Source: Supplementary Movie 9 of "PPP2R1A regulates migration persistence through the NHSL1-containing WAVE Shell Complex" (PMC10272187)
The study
The authors study how cells control the direction of their migration, using MCF10A cells, an immortalised but non-transformed human mammary epithelial line. They test two proteins: PPP2R1A, a scaffold subunit of the PP2A phosphatase complex, and NHSL1, a Nance-Horan Syndrome family protein.

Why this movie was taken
It compares single and combined depletion in a 2D random migration assay. Four panels, labelled in the frames: control non-targeting siRNA (top left), PPP2R1A siRNA (top right), NHSL1 siRNA (bottom left), both siRNAs (bottom right). Single cells on fibronectin-coated dishes were filmed with a 10x objective; the images are greyscale, with no fluorescent marker described. Red lines are tracks of individual cells, drawn by manual tracking; not every cell need be tracked. The printed clock runs from 0 to 05:50 h over 36 frames, about 10 min apart. Scale bar 40 µm.

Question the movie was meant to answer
How do the paths and the directional persistence of single cells compare between control cells and cells depleted of PPP2R1A, NHSL1 or both?

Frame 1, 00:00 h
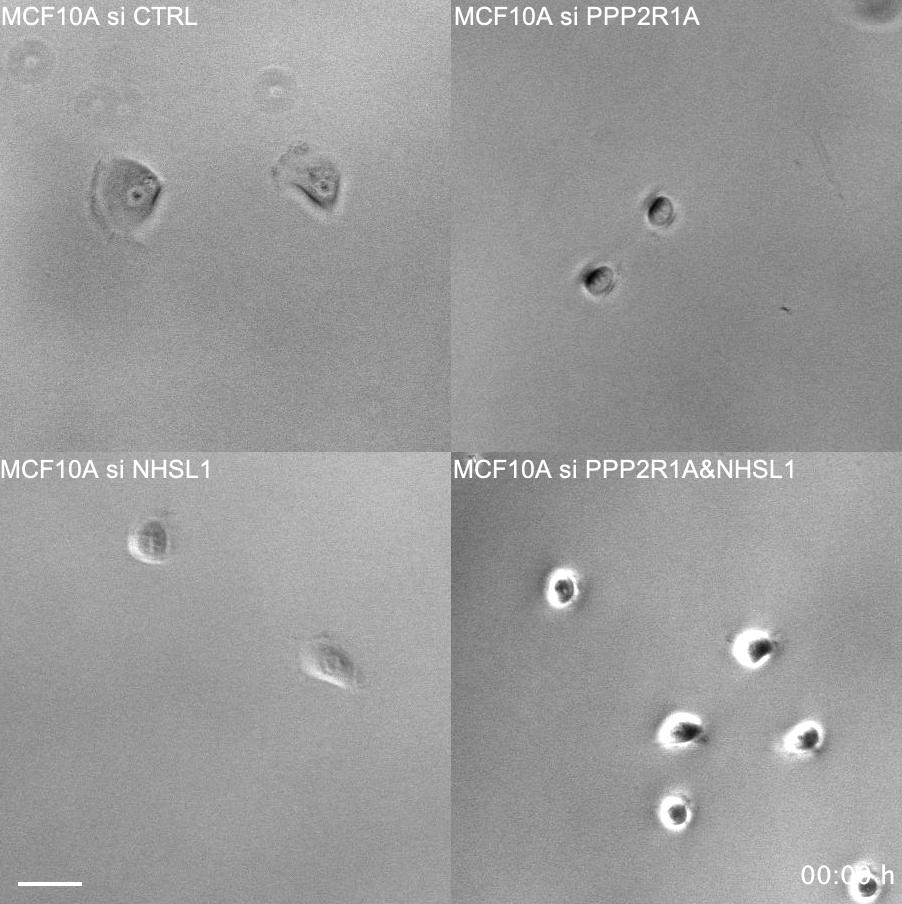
Each MCF10A cell here is migrating alone on fibronectin, with no neighbours or imposed gradient to guide it, so its direction must come from its own front-rear polarity. In migrating cells generally, Rac1 activates the WAVE complex, which turns on Arp2/3 to build the branched actin that pushes out a lamellipodium. Integrins grip the fibronectin, and myosin contraction pulls up the rear. Feedback that keeps protrusion at the existing front makes a path persistent, whereas competing fronts make the cell turn. NHSL1 binds the WAVE complex and active Rac, and in B16-F1 melanoma cells its loss raised speed and persistence, so there it acts as a brake [PMC8478917]. PPP2R1A scaffolds PP2A phosphatases. Depleting them singly and together asks whether each helps or limits holding a direction and whether they act in a common pathway.

At time zero the two control cells are already spread and polarised, each with a broad, thin lamella on one side and the nucleus set toward the opposite, narrower end. The PPP2R1A-depleted cells are compact, about 20 µm across, with little visible lamella. One NHSL1-depleted cell is rounded and the other elongated. The doubly depleted cells are also compact, some tapered, though their bright halos partly reflect optics and focus. Incomplete spreading could explain these shapes as well as depletion could. No tracks exist yet, so persistence cannot be judged.

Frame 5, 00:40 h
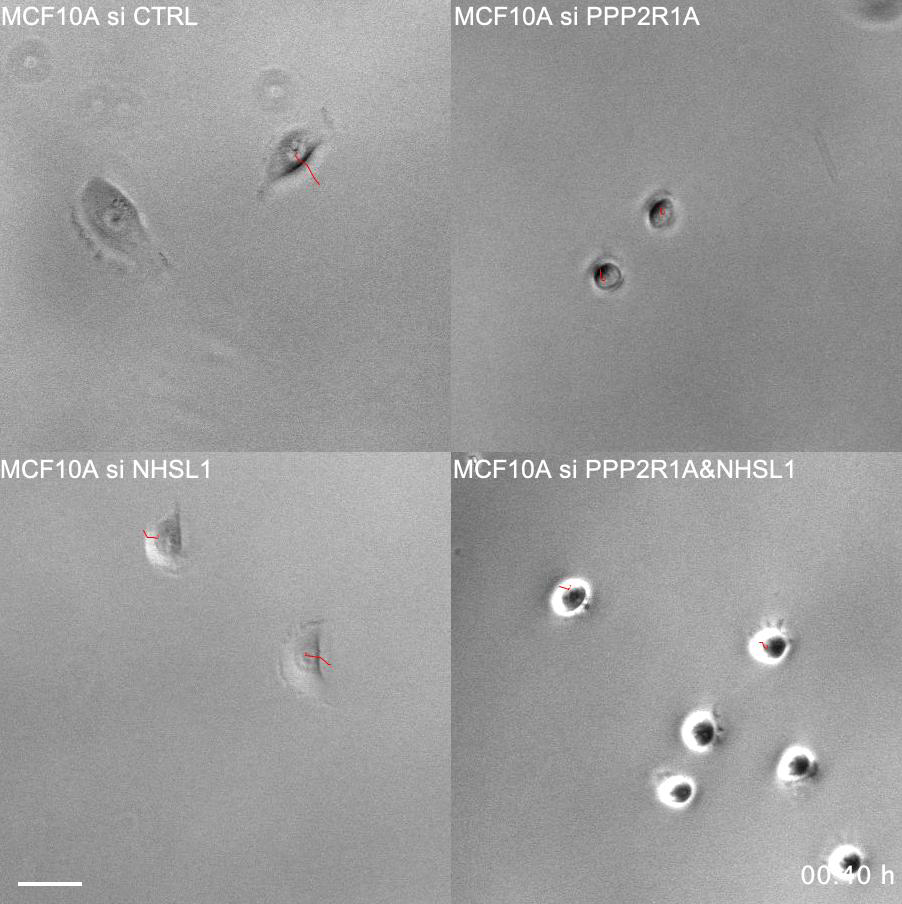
The control cells are turning polarity into travel. The tracked one covers about 24 µm in 40 minutes, nearly straight, and stretches crosswise to its path, as expected when one broad front pulls the cell body along. Its untracked neighbour also advances, toward its ruffling lamella. Both probably keep actin assembly focused on one side.

The NHSL1-depleted cells spread, so their earlier compact shapes were at least partly temporary. One forms a crescent with a broad lamella leading and a straighter rear, and moves about 17 µm, so it can still build a front. The other also shifts, after an early turn.

The PPP2R1A-depleted cells stay round and shift only a few micrometres on short, bent tracks. The doubly depleted cells also remain compact, with small protrusions that change sides in at least one cell and modest displacements. Weak adhesion or slow spreading could limit both groups, so poor travel does not yet mean lost persistence.

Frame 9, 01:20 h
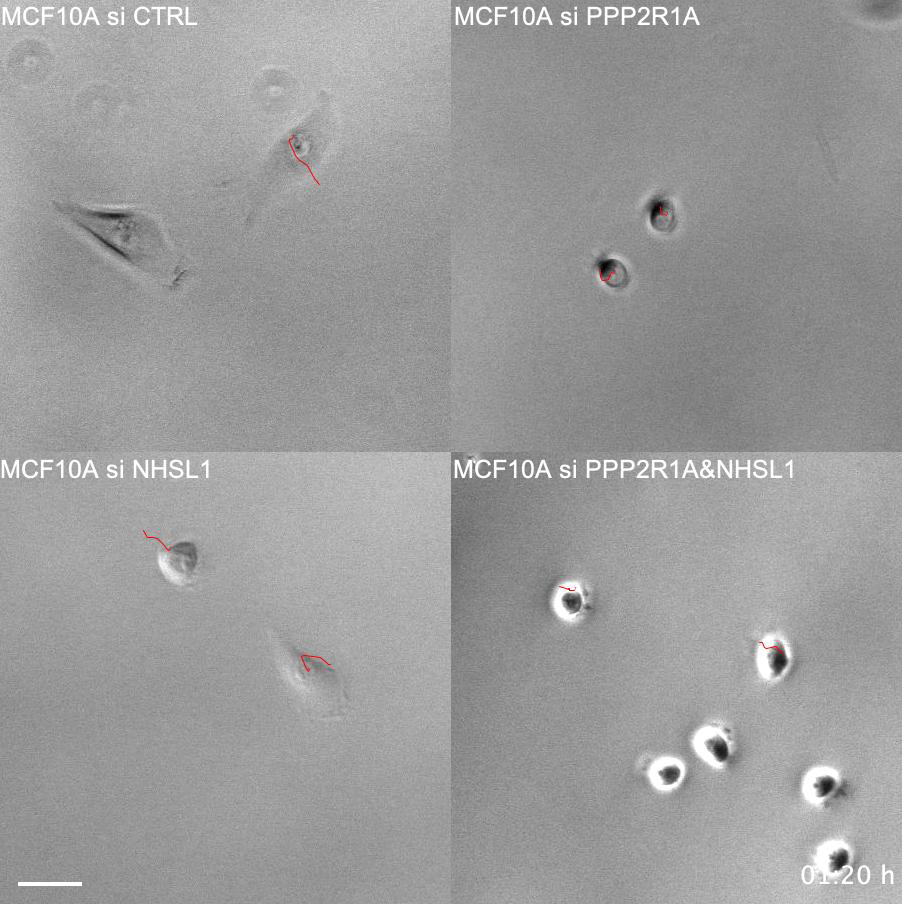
Cells that had a clear front are now reorganising it, and control cells do this too. The tracked control cell keeps nearly the same heading but adds only about 10 µm, as it flattens and stretches across its path to nearly 100 µm. Its opposite ends probably pull against each other and slow the body. Its neighbour loses the broad side lamella and becomes spindle-shaped, with ruffles kept at one end, so my suggestion that it holds one front no longer fits.

The leading NHSL1-depleted cell loses its crescent lamella, and its track doubles back as a new thin sheet spreads on nearly the opposite side. The other retracts its pointed end and compacts while still moving. These cells thus build fronts, but one has just failed to keep its own.

PPP2R1A-depleted cells remain round on curling tracks. Doubly depleted cells put out short protrusions that switch sides within 10–20 minutes. One tracked cell hovers, while the other gains about 12 µm and an untracked one about 20 µm, so their compact shape does not prevent movement.

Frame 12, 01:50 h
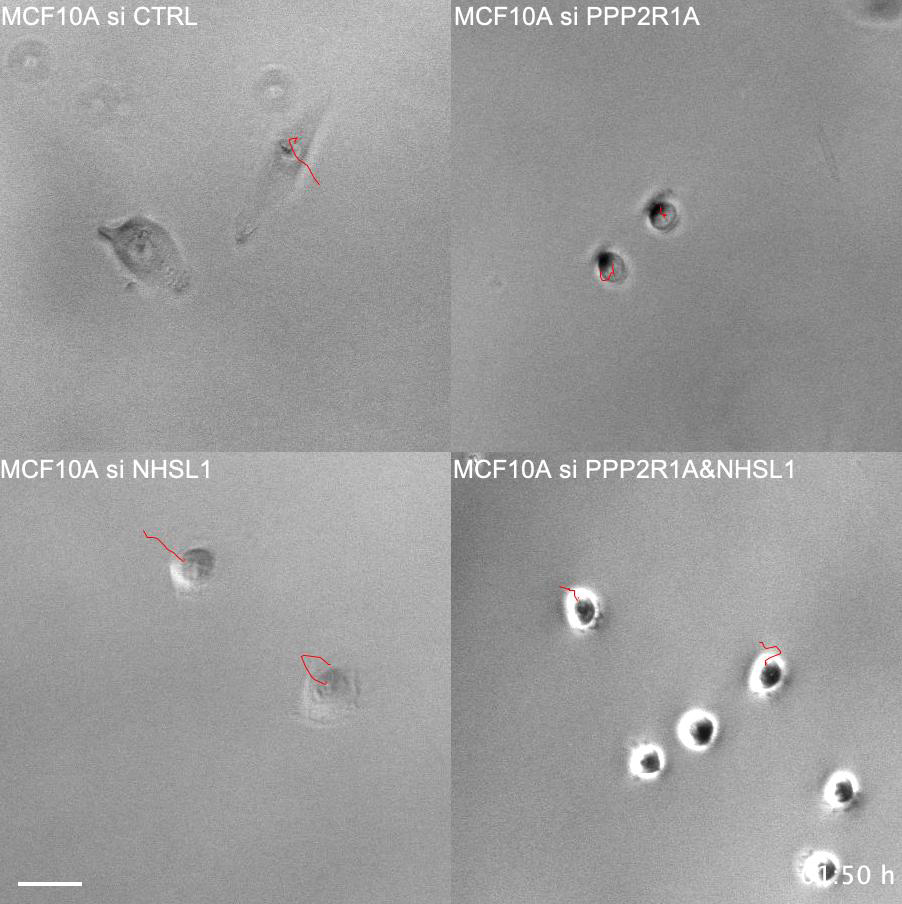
Rear release now powers travel in cells that already had a front. The untracked control cell kept ruffling at one end while its long tail shortened slowly, then came in by about 30 µm, mostly within the last 10 minutes. Its nucleus advanced and its body broadened, as if tension stored along the tail was released once adhesions let go. The tracked control cell instead stalls in a small hook, stretched beyond 100 µm across its former path, which fits two opposed ends pulling against each other.

The NHSL1-depleted cell that reversed pulled in its old pointed end and now follows its new lamella, about 14 µm further. Its compact companion holds a nearly straight course, so NHSL1 loss does not abolish persistence in every cell.

Both tracked doubly depleted cells turn sharply, one after a protrusion forms at its new front. A neighbour keeps protrusions on its advancing side for about 20–30 minutes, so not all these fronts are short-lived. PPP2R1A-depleted cells still barely travel.

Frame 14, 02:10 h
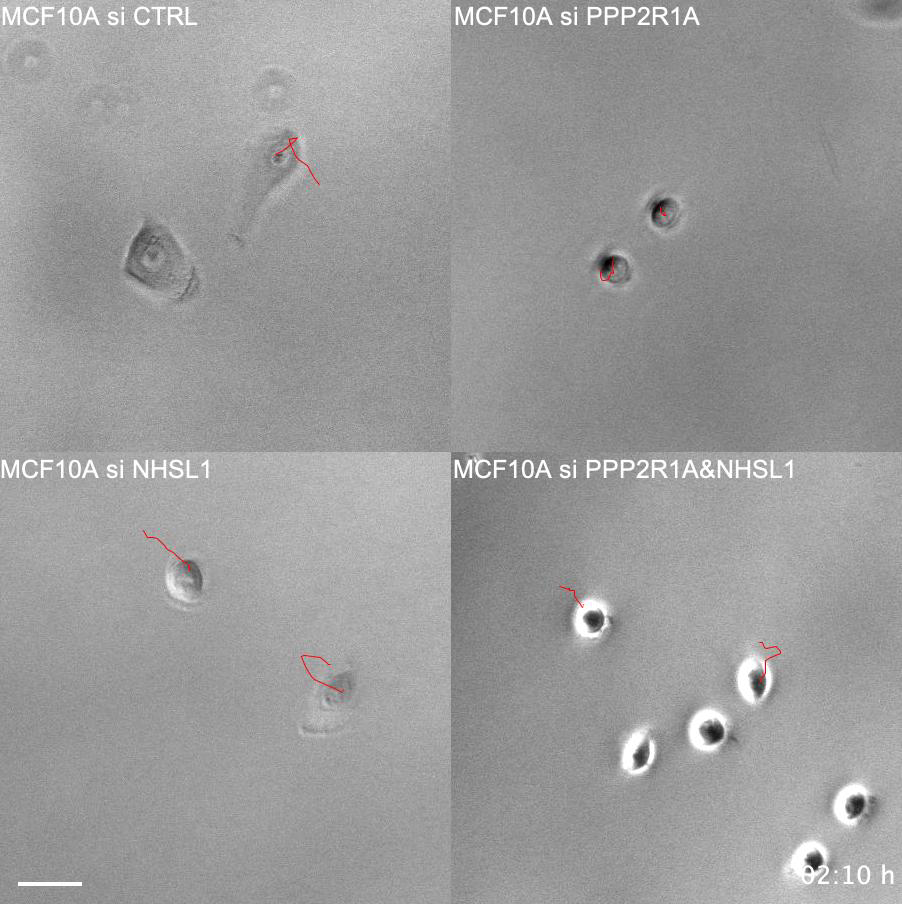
The tug-of-war in the tracked control cell resolves when one end lets go. It stays stretched beyond 100 µm at 02:00, then loses about 30 µm from its far pointed end within 10 minutes. Its nucleus shifts about 10–15 µm toward the end still attached, roughly at right angles to its first heading. This supports opposed ends having caused the stall: probably adhesions failed on one side and contractility pulled the body toward the other, so a control cell can turn through rear selection. Its neighbour pulls in its remaining rear point and still advances toward the same ruffling edge, a sustained front.

The NHSL1-depleted cell that reversed widens a thin lamella, but it also ruffles along an adjacent edge at 01:50–02:00. Its nucleus moves only about 7 µm, diagonally between the two, so it probably has two working fronts rather than one. Its companion bends toward its own small lamella.

Several doubly depleted cells travel 7–11 µm, some with short protrusions on the advancing side, and one tracked cell elongates along its path. PPP2R1A-depleted cells remain round and nearly stationary.

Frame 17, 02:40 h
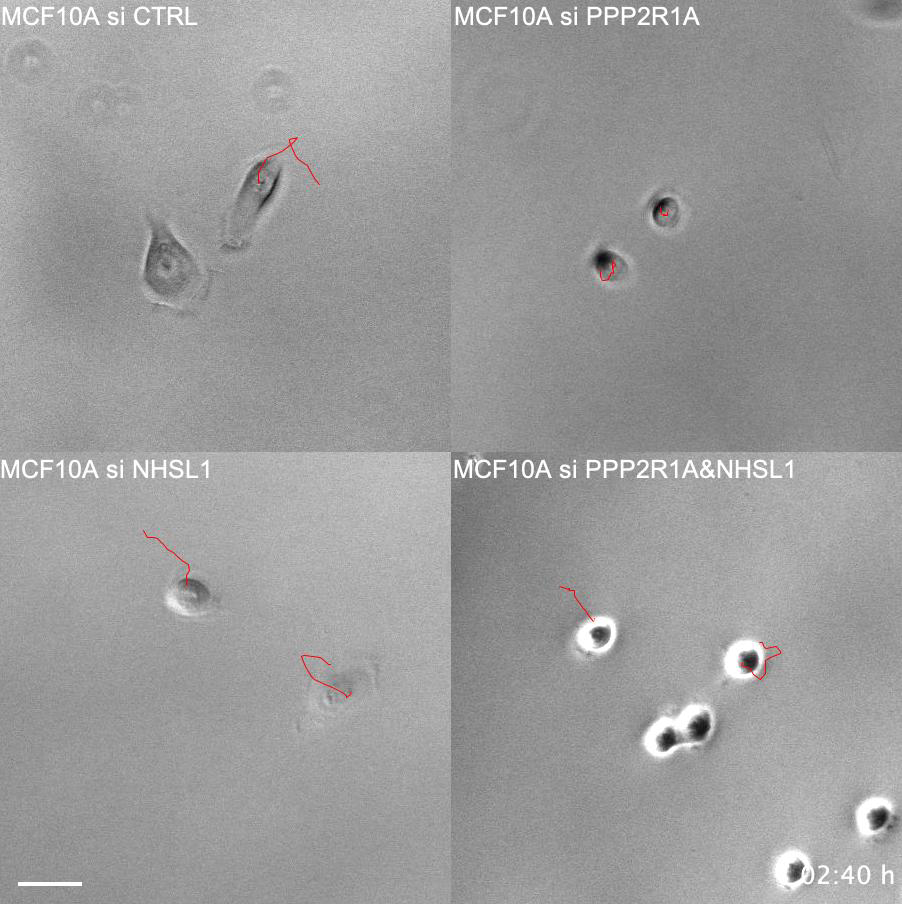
The tracked control cell now turns the end that held on during its tug-of-war into a working front. That narrow end becomes blunter and ruffled by 02:40, while the nucleus moves about 20 µm toward it and the released side closes in, shortening the cell. Traction there probably recruited new actin assembly, so rear release would have set the new heading. Its neighbour keeps ruffling ahead while its opposite corner draws out into a tail.

The reversed NHSL1-depleted cell shrinks its broad lamella and spreads a thin sheet on the opposite side. Its nucleus hardly moves, which fits two competing fronts. Its companion keeps its new heading, about 7 µm further.

One tracked doubly depleted cell rounds up and doubles back within about 10 minutes, so its earlier elongation did not predict its direction; the other continues nearly straight. Two untracked neighbours converge over the last 20 minutes, their nuclei closing from about 45 to 22 µm, and touch by 02:40. This pair is contact rather than division, and their paths no longer report purely single-cell steering. PPP2R1A-depleted cells still barely travel.

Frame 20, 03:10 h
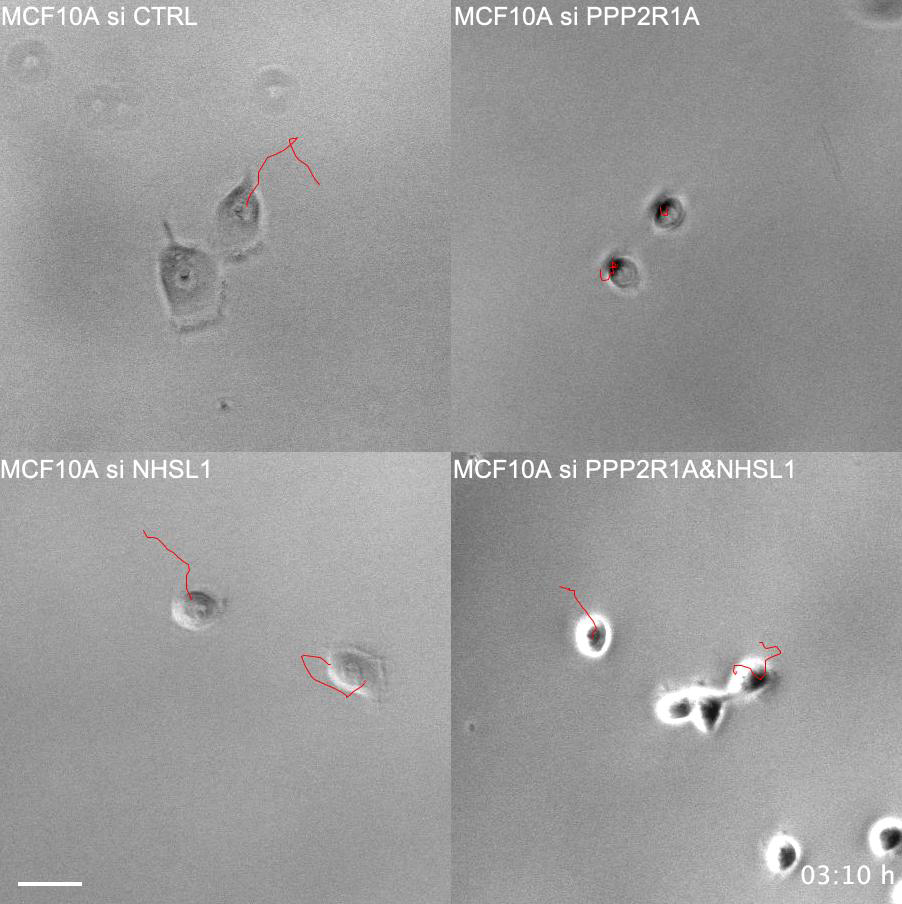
The control cells now run a clean front-rear cycle, and it brings them together. The tracked cell keeps the heading it took after rear release: its nucleus advances about 15 µm behind a ruffling front while its rear narrows to a short point. Its neighbour moves about 13 µm, with a broad ruffling lamella ahead and only a thin tail behind. Their edges appear to meet from about 03:00, so contact may steer them from here.

In the formerly reversed NHSL1-depleted cell, the front competition ends when one side retracts between 02:50 and 03:00. The cell then turns sharply toward its remaining ruffling edge, so it can still select a front. Its companion continues nearly straight.

The doubly depleted cell that had travelled straight now hovers as a side protrusion appears and vanishes within 20 minutes. One cell of the touching pair reaches toward the other tracked cell at 03:00 and is joined to it by a tapered bridge by 03:10. The tracked cell meanwhile ruffles on its far side and its nucleus shifts about 9 µm away, so this path is no longer purely single-cell. One PPP2R1A-depleted cell briefly tapers and shifts several micrometres; its companion stays put.

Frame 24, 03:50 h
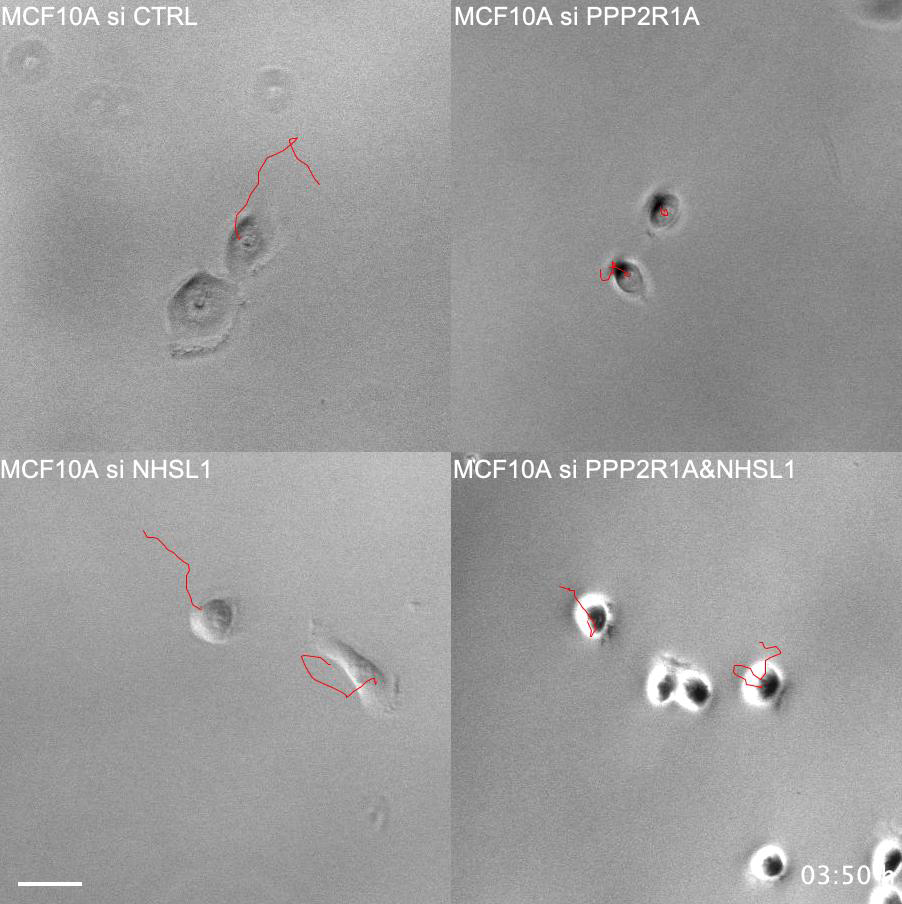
Contact now has different outcomes. The control cells stay joined and move in tandem, each nucleus advancing about 20 µm in 40 minutes. Both retract their rear points early, and the leading cell keeps its broad ruffling lamella on the side away from the junction. Adhesion there may suppress protrusion and reinforce this polarity, so the straight travel is not purely single-cell persistence.

The doubly depleted tracked cell instead leaves its neighbours: the bridge thins to a thread by 03:30 and is gone by 03:40, when the cell again ruffles on its far side and continues away. It was already ruffling there while joined, so its own traction may have broken the link, though contact repulsion could also explain the retreat. The other tracked cell doubles back after a brief protrusion at 03:30.

The NHSL1-depleted cell that selected a front draws out to about 75 µm, its ruffling end pulling against a long, still-attached rear, so travel is modest. Its companion veers toward its small lateral lamella.

One PPP2R1A-depleted cell holds a taper for about 30 minutes and creeps that way, so it can polarise weakly; its companion still circles in place.

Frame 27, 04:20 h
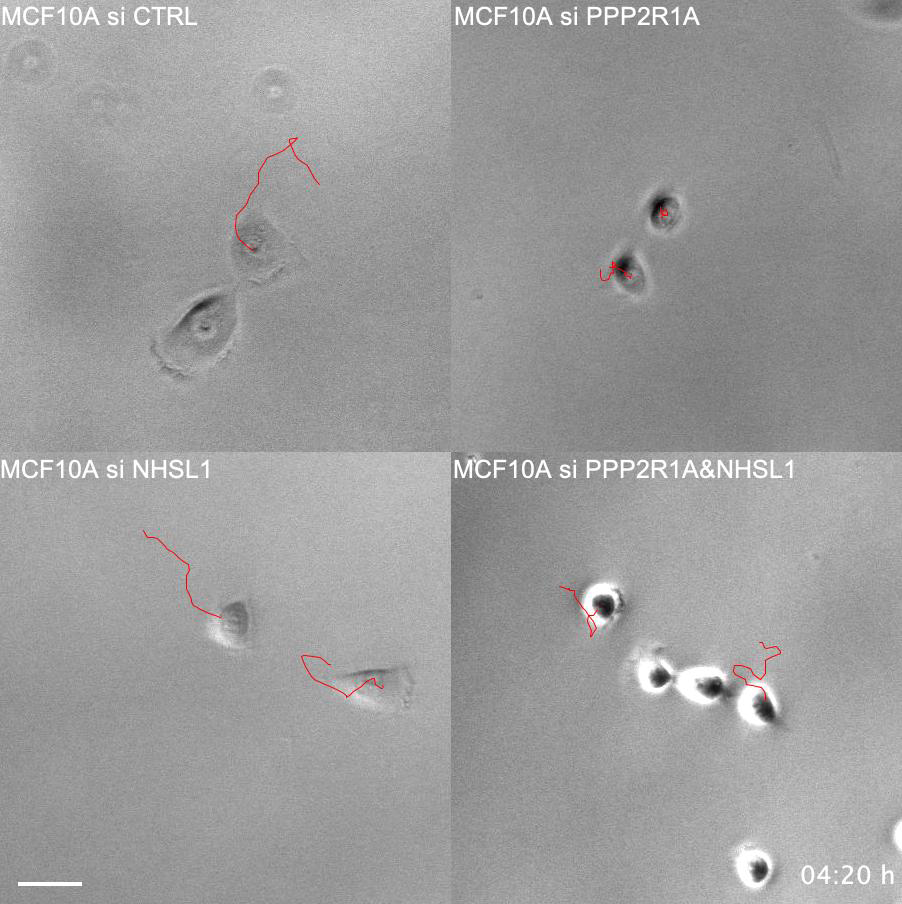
Joined cells now pull apart. The leading control cell keeps its ruffling front away from the junction, and its nucleus advances about 15 µm as its rear tapers into a narrowing contact. The tracked control cell stops following: it spreads a lamella on a side free of its neighbour and turns that way, so their tandem movement was temporary. Contact probably discourages protrusion nearby, although pulling at the junction could also help.

The stretched NHSL1-depleted cell releases its rear between 04:00 and 04:10, shortening as its front broadens, yet its nucleus gains only about 5 µm. Its companion keeps the small lateral lamella and travels about 15 µm toward it, so this front outlasts the turn.

The doubly depleted pair stretches to a thin bridge, nuclei separating from about 22 to 34 µm, while the outer cell's ruffles shift position. The nearby tracked cell turns toward a fresh protrusion; the other creeps back along its reversed course. PPP2R1A-depleted cells barely move.

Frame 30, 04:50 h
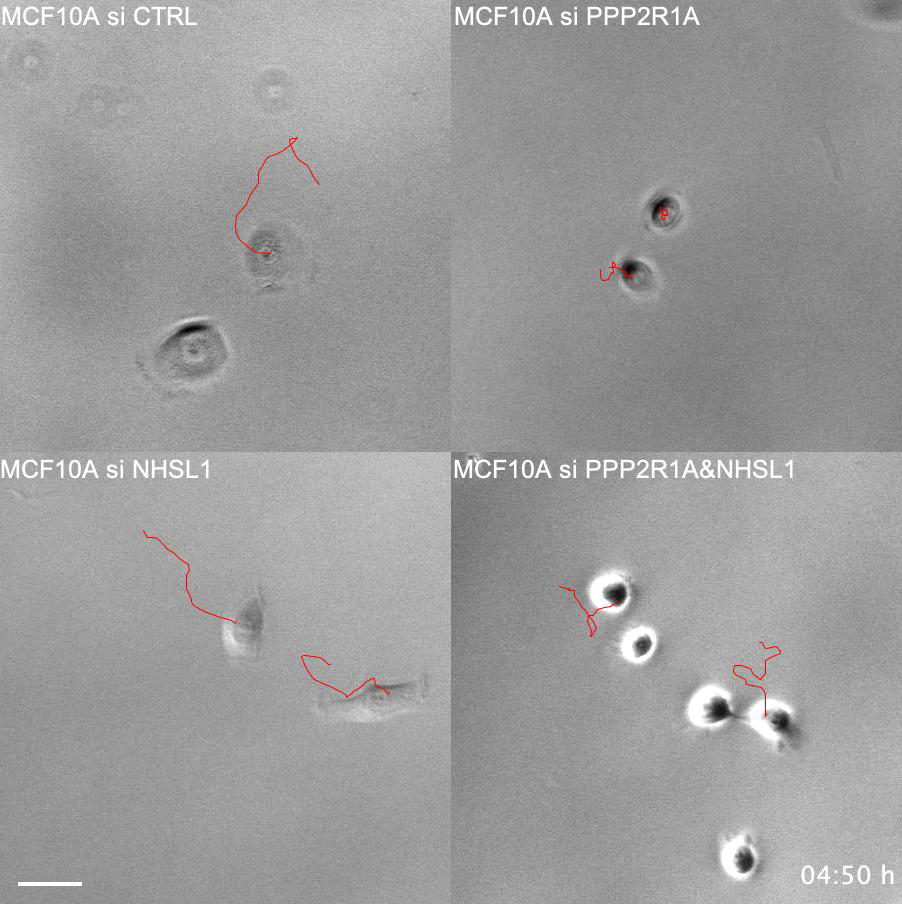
Separation now follows contact in two conditions. The control cells part by 04:30: the leader draws in its tapered rear, keeps ruffling ahead and moves about 15 µm, while the tracked cell gains about 10 µm toward its new lamella. Each front outlasts the junction, so contact is not needed to maintain it, though it may have set it.

The doubly depleted bridge also breaks by 04:30. Its outer cell retracts the leftover tail and advances about 20 µm toward its former ruffles, but then rounds with little protrusion left. The inner cell meets the nearby tracked cell, and their junction thins to a strand by 04:50. That tracked cell keeps a protrusion on its free side and moves about 11 µm, so this path is again not purely single-cell. The other tracked cell turns off its reversed course.

The previously shortened NHSL1-depleted cell stretches again to about 70 µm, extending its rear mainly between 04:30 and 04:40 while its front still advances, which suggests renewed front competition. Its companion holds its heading. PPP2R1A-depleted cells barely move.

